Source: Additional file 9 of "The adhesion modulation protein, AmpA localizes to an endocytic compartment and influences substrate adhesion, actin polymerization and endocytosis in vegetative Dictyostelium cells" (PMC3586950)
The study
The authors compare wild-type Dictyostelium discoideum amoebae with cells lacking the ampA gene (knockout) and cells making too much AmpA. They test what AmpA does in cell migration, adhesion to the substrate, actin and endocytosis during growth.

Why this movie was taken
It is the knockout member of a set of three (wild type, knockout, overexpresser) filmed under agar. Growing cells are placed in a well cut in a thin layer of 0.8% agar on a glass cover slip; folic acid (0.5 mM), a chemoattractant, is in another well. Cells slip under the agar and are squeezed between it and the glass. Imaging began 3 to 5 h after adding cells, from underneath with a 40x objective. One panel, greyscale light image, no fluorescent marker described for this movie. One frame every 10 s for 5 min (31 frames); playback 2 frames per second. Scale bar 20 µm. The direction of the folic acid source is not marked in the frames.

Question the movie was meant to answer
How do cells without AmpA move, and what shapes do they take, when they are under agar on glass with a folic acid source nearby?

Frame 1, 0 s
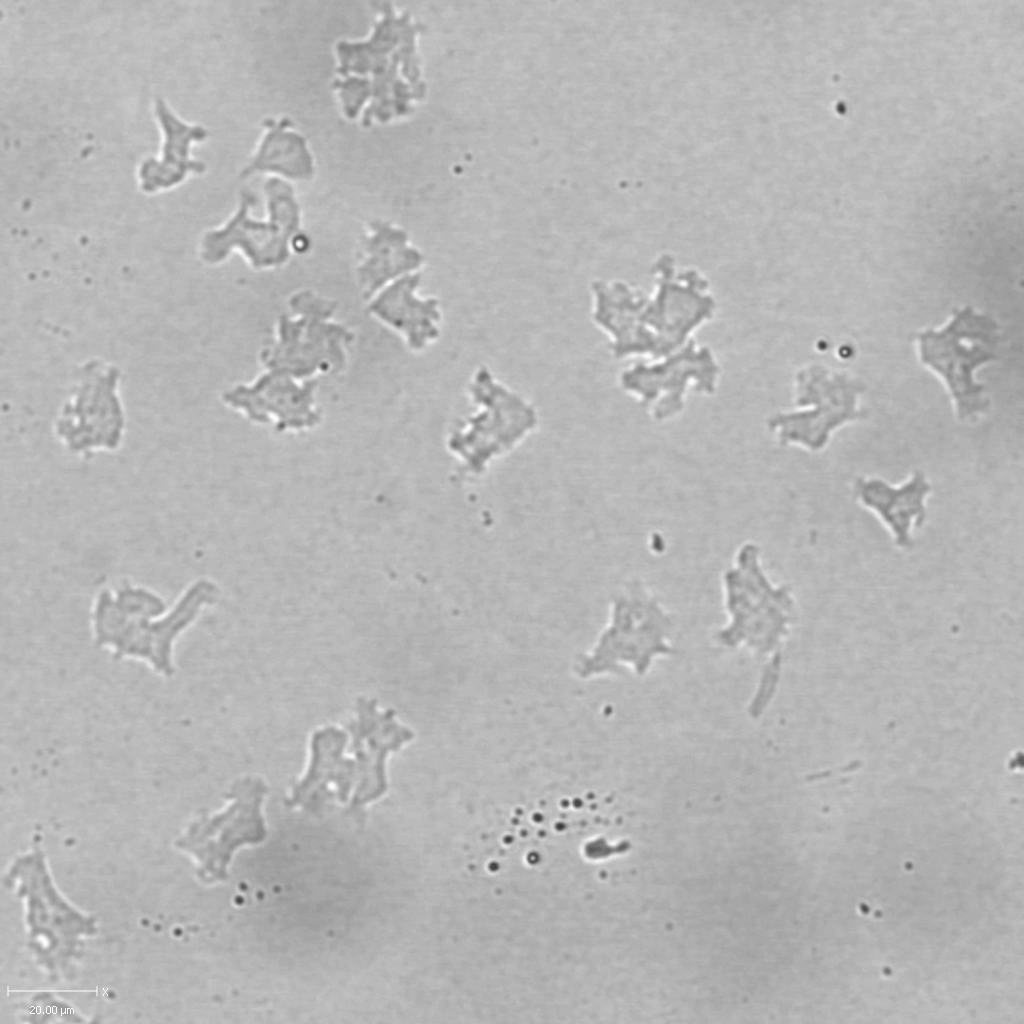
These growing Dictyostelium amoebae lack AmpA, a secreted protein that earlier work on development linked to limiting cell-cell and cell-substrate adhesion. A Dictyostelium cell normally crawls by polymerising branched actin into pseudopods at its front, gripping the glass transiently, and contracting its rear with myosin II; under stiff agarose, starved cells often push forward with pressure-driven blebs instead (PMC7007555). Growing cells hunt bacteria by sensing folic acid through a G-protein-coupled receptor (PMC5969738), which biases where pseudopods form and persist. Under agar, each cell must also push into a tight gap, with much of its surface held against glass. The experiment asks whether cells without AmpA can still polarise, release their rears and travel.

About two dozen cells are already beneath the agar, spread to roughly 20 µm and so thin that they give little contrast, as expected of squeezed cells. Most have ragged outlines with many short projections on several sides, so protrusive activity seems divided among competing sites. A few are simpler: one is fan-shaped with a tapered end, and others extend one or two long arms. A narrow rod about 14 µm long touches the lower edge of a ragged cell at lower right; a still image cannot say whether it is a process or material on the glass. Several cells sit in pairs or threes, with narrow boundaries still visible between them; these may be adhering, recently divided or merely touching. The cells share no obvious axis, but a still image cannot show direction or speed, and the folate source is unmarked.

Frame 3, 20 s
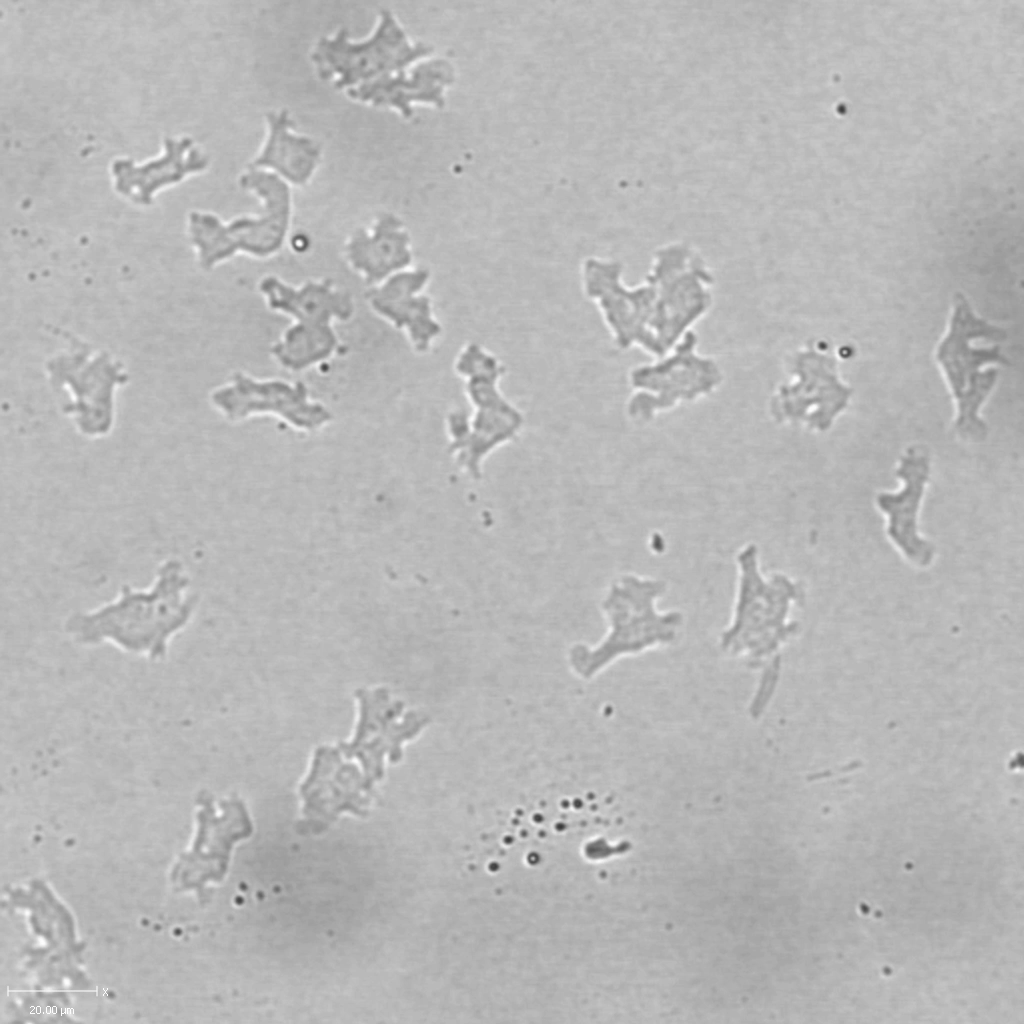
The knockout cells are rebuilding their actin edges quickly: within 20 s most have withdrawn old projections and pushed out new ones, so AmpA is not needed for protrusion or local retraction. The cell with the long arm loses it as a distinct arm by 10 s, then extends about 6 µm from its opposite side. The small cell at upper left withdraws its thin spike while its other end advances a similar distance. Local actin disassembly and myosin II contraction probably drive such retractions.

Shape change still exceeds net travel. Most cell bodies shift only a few micrometres, and a triangular cell simply lengthens at both ends, as if two fronts compete. No shared direction is evident, though 20 s is too short to judge folate guidance.

Contacts can loosen: in the left-centre group, the lower cell comes away cleanly from its neighbour above. That neighbour has narrowed to a waist, which could be two touching cells or one constricted cell. Other pairs remain in contact.

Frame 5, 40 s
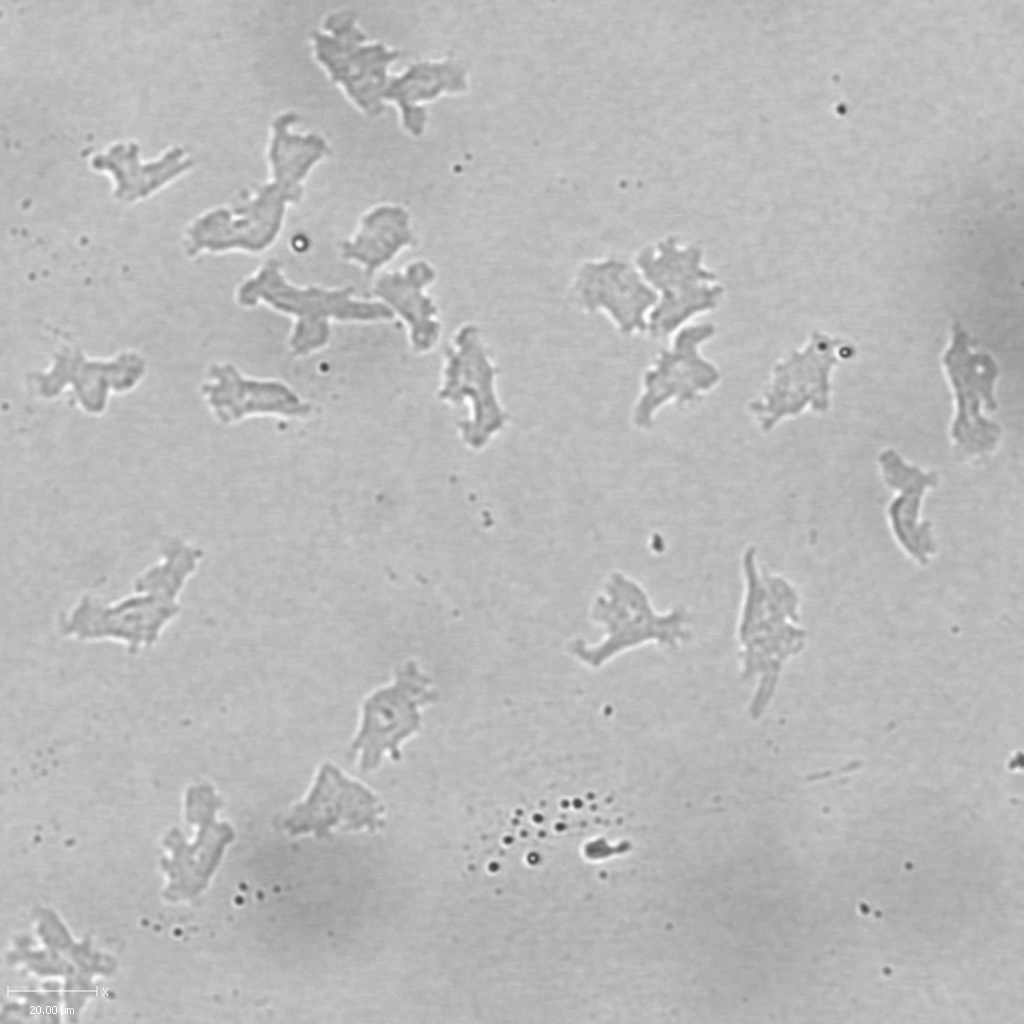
Some knockout cells are turning shape change into travel, so they can release their rears without AmpA. The small isolated cell beside the curled one advances its leading end about 4-5 µm in 20 s and draws its rear in by nearly as much. A central cell loses its waist and side arms, extends one end and withdraws the other by roughly 5 µm. These cells head in different directions, giving no sign yet of shared folate guidance.

Other cells still split their effort. The waisted cell in the left-centre group pushes an arm about 9 µm toward its neighbour while its opposite arm also lengthens. Its lower lobe shrinks with no boundary appearing, which favours one constricted cell feeding cytoplasm into new fronts, probably helped by cortical contraction.

Contacts are also giving way: the lower pair has parted cleanly, and the top pair's broad contact has narrowed. Any adhesion between these cells is therefore reversible within tens of seconds, though only the wild type can show whether that is unusual.

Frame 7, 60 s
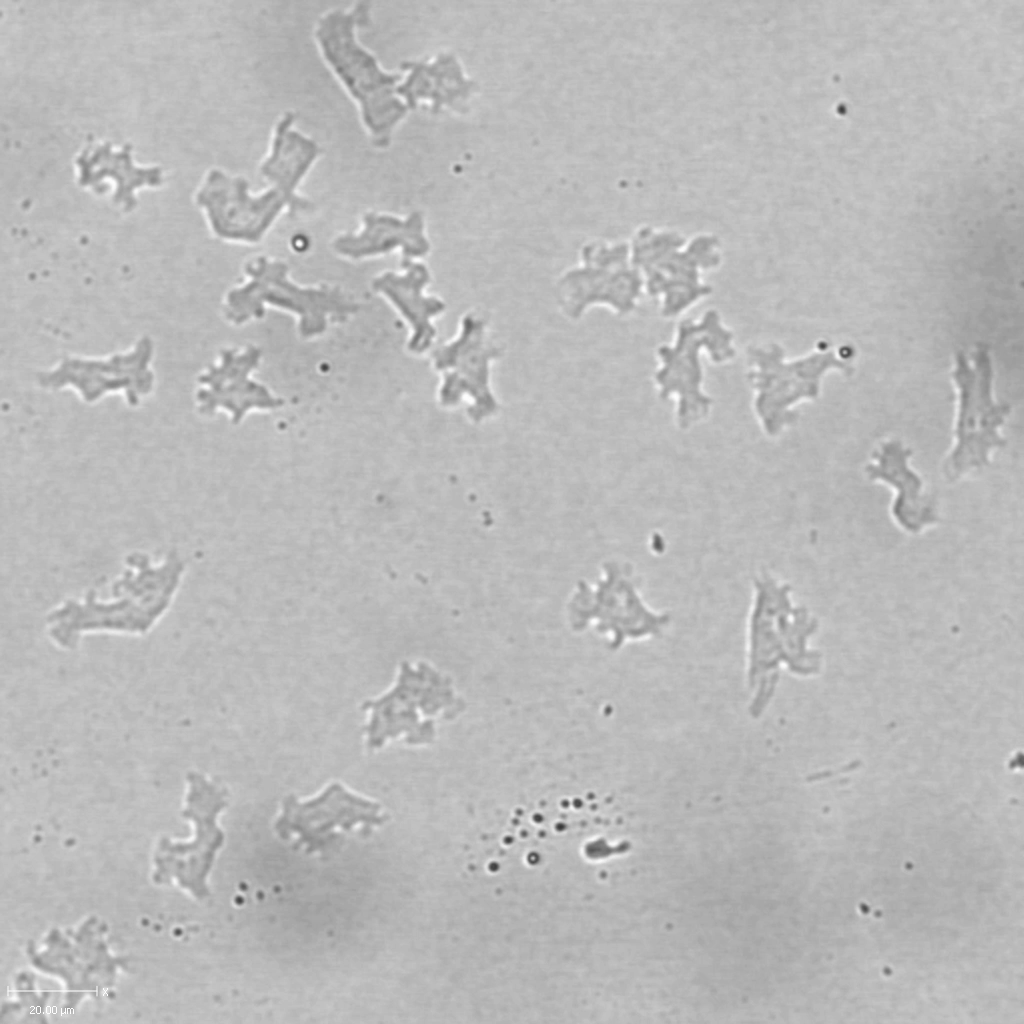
Protrusions keep competing in these knockout cells, and this interval shows some losing. The left-centre cell that was reaching toward its neighbour withdraws that arm by about 8 µm, mostly after 50 s, while its opposite end gains about 3 µm. Actin assembly has probably failed at the first front, letting cortical contraction pull it in.

Retraction does not guarantee a settled direction. The cell left of the ragged lower-right cell, drawn into a triangle by 40 s, loses its long lower arm, shortens another and bulges elsewhere. The small isolated cell that had begun to travel draws in its tapered end by about 6 µm, but now has projections all round, so its polarity has weakened.

The ragged lower-right cell withdraws its upper spike by about 5 µm and widens sideways. The narrow rod at its lower edge keeps its shape and place as the cell's own lower edge creeps over it, so the rod is most likely material on the glass and not an anchored process. Still no shared heading is evident.

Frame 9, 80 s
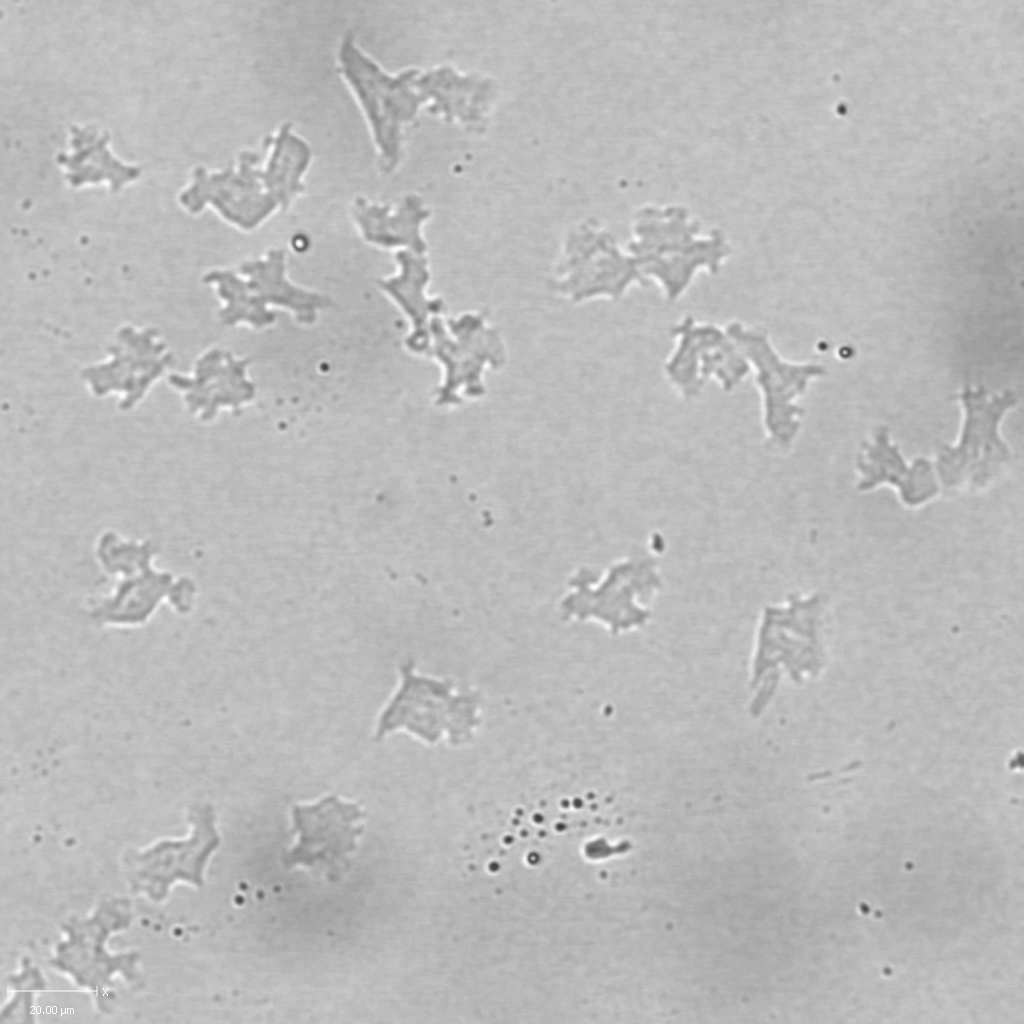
The knockout cells are now pulling in whole long processes, so AmpA is not required to free extended attachments from the glass. The left-edge cell draws in its tapered arm by about 9 µm and gains about 4 µm at its other end. The fan-shaped cell below withdraws its narrow end a similar distance, but its leading side divides into two lobes. Contraction is therefore clearing rears faster than these cells settle on one front. The ragged lower-right cell likewise draws in its upper edge by several micrometres while its body shifts sideways past the rod on the glass, so it shows no sign of being held back.

New contacts form as cells meet. Two right-centre neighbours join through opposing arms by 70 s, the far-right pair meets by 80 s, and the upper-left pair broadens its contact. Crowding and chance encounters could explain this without stronger adhesion. The left-edge cell and its neighbour shift toward each other, so common folate guidance is still not apparent.

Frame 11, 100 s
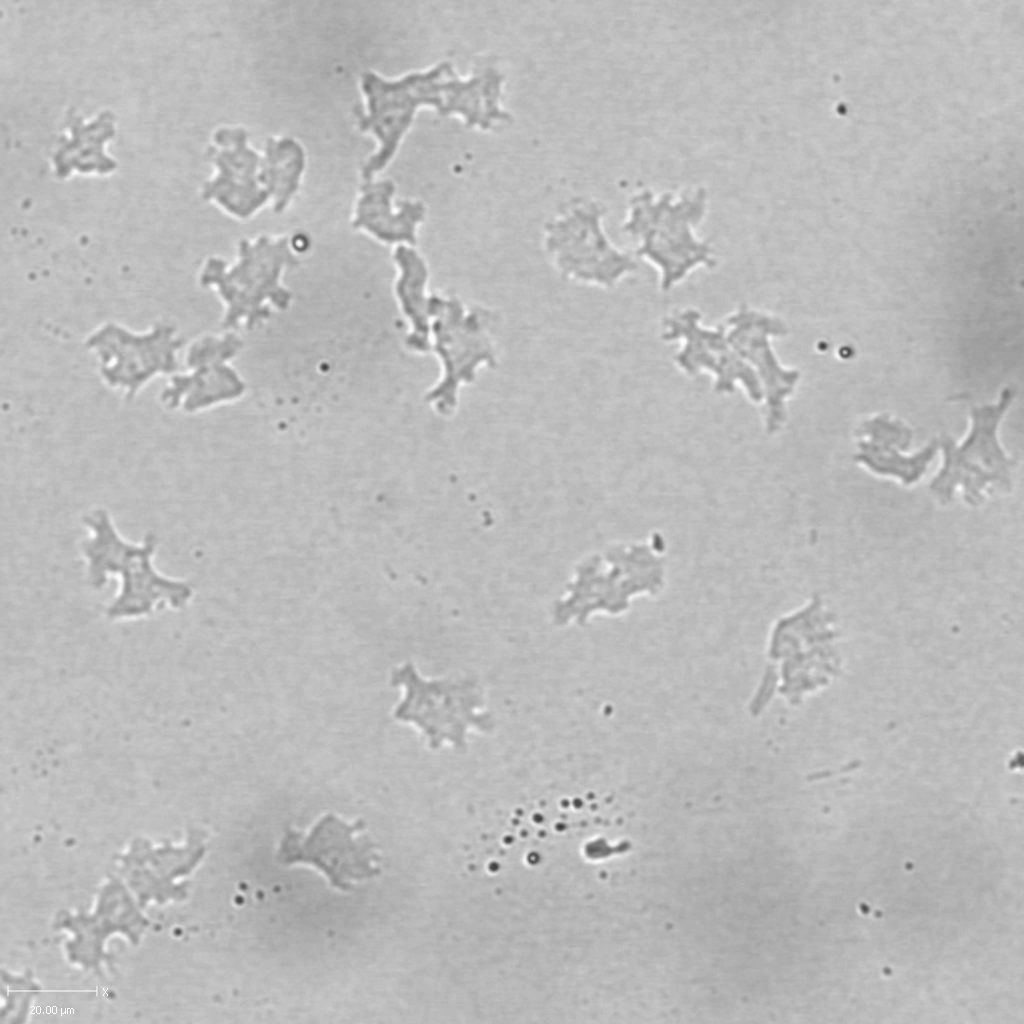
Contacts between the knockout cells are turning over as fast as their protrusions. The two ragged cells above right-centre separate at their joining tips, while the pair just below them, linked only at the top at 80 s, now lie side by side. The lower-left pair meets by 90 s, and the topmost cell, now triangular, reaches the cell beneath it with its lower arm. Such quick gains and losses fit transient contact in a crowd better than permanent adhesion.

Rear and side processes are released freely. The topmost cell withdraws its upper spike by about 8 µm, and the left-centre waisted cell loses its long side arm by a similar distance. The latter builds new edges above and below, so it reorients more than it travels. The ragged lower-right cell moves about 4 µm along and away from the rod, which stays where it was; this is a cell passing an object, not a process resisting cortical pull. Headings remain mixed.

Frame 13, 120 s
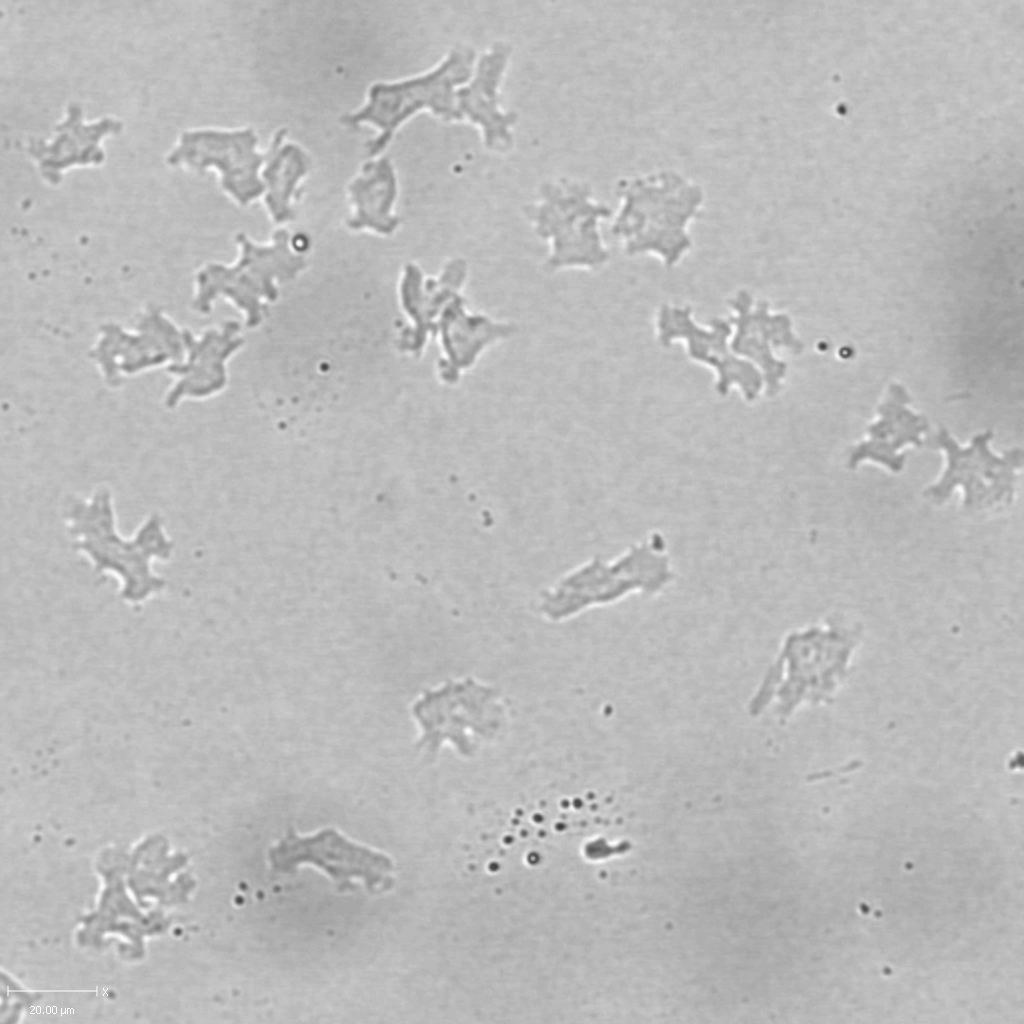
The knockout cells hold some extensions for tens of seconds and then release them abruptly. The outer cell of the far-right pair keeps its upper spike until 110 s, then loses about 9 µm of it within 10 s. That delay followed by fast withdrawal suggests a hold on the glass gave way under cortical tension, though a sudden rise in contraction could also explain it. The ragged lower-right cell creeps a further few micrometres with a rounded, many-pointed outline and no sign of a held rear.

Two cells now lengthen at both ends. The compact cell near the centre, which lost its arms by 60 s, sheds its side projections and narrows, and the lower cell right of the lower-left pair stretches into an arch; each probably has two fronts pulling against each other. Travel continues elsewhere: the lower-centre cell draws in its rear spike and shifts about 4 µm in 20 s.

The topmost cell's lower arm shortens by about 5 µm, and the cell beneath moves the same way, parting from its lower neighbour. Other cells head elsewhere.

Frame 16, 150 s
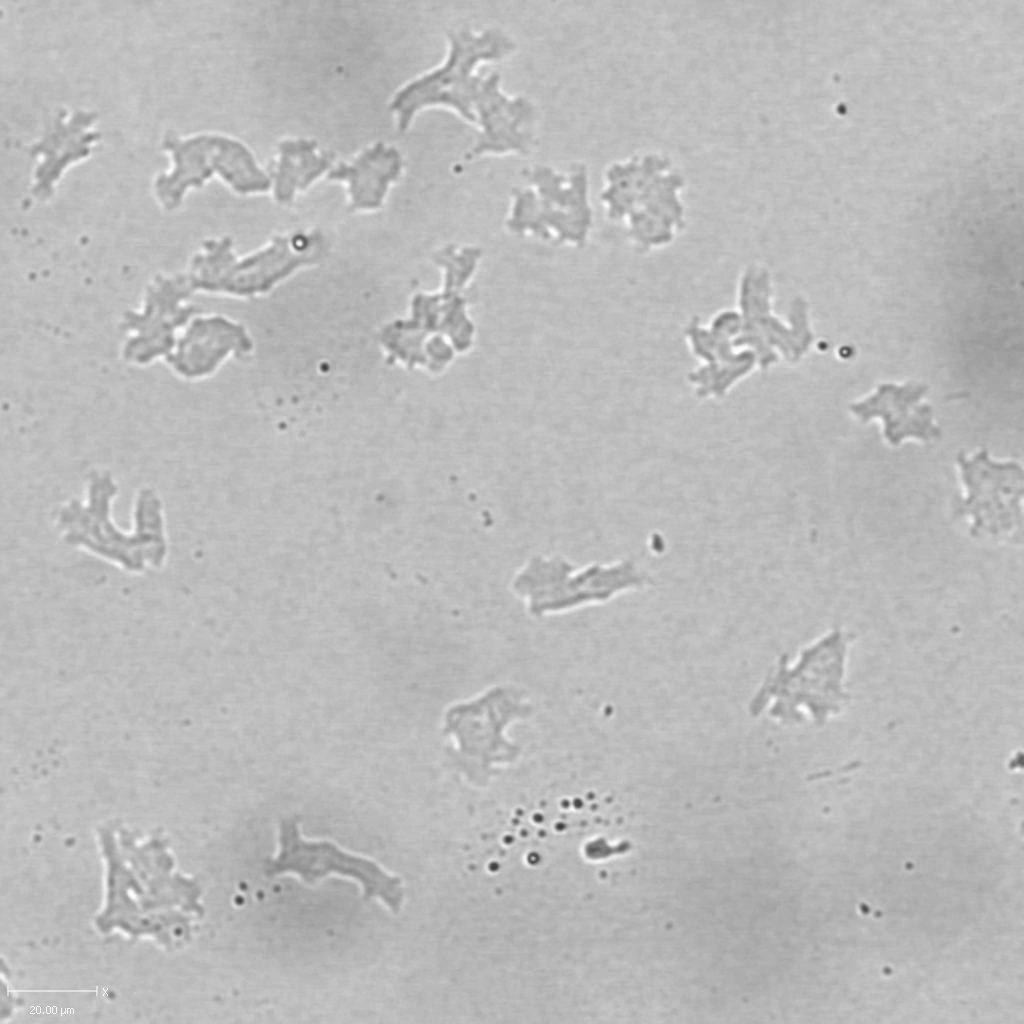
Knockout cells that had been stretched between two ends can let one front win and move as whole bodies. The narrowed central cell advances one end by about 6 µm and withdraws the other by 5-6 µm, mostly after 140 s. The lower-centre cell shifts about 6-7 µm in roughly the opposite direction, so the headings still differ. The topmost cell pulls in its trailing arms by about 10 µm while a front extends past its neighbour, so release and protrusion work together without AmpA. The arched cell stays unresolved, stretching thinner between two ends and raising a new lobe near one of them. The ragged lower-right cell pushes out an upper spike by 130 s, loses most of it by 150 s, and spreads back against the rod on the glass.

Contacts still turn over: the far-right pair touches again by 130 s and then separates by several micrometres, while the left-centre waisted cell meets the cell below it. In two clusters, round outlines about 5-6 µm across appear where cells meet. They may be gaps enclosed by lobes or folded lobes; an engulfing cup is possible, but nothing here shows uptake.

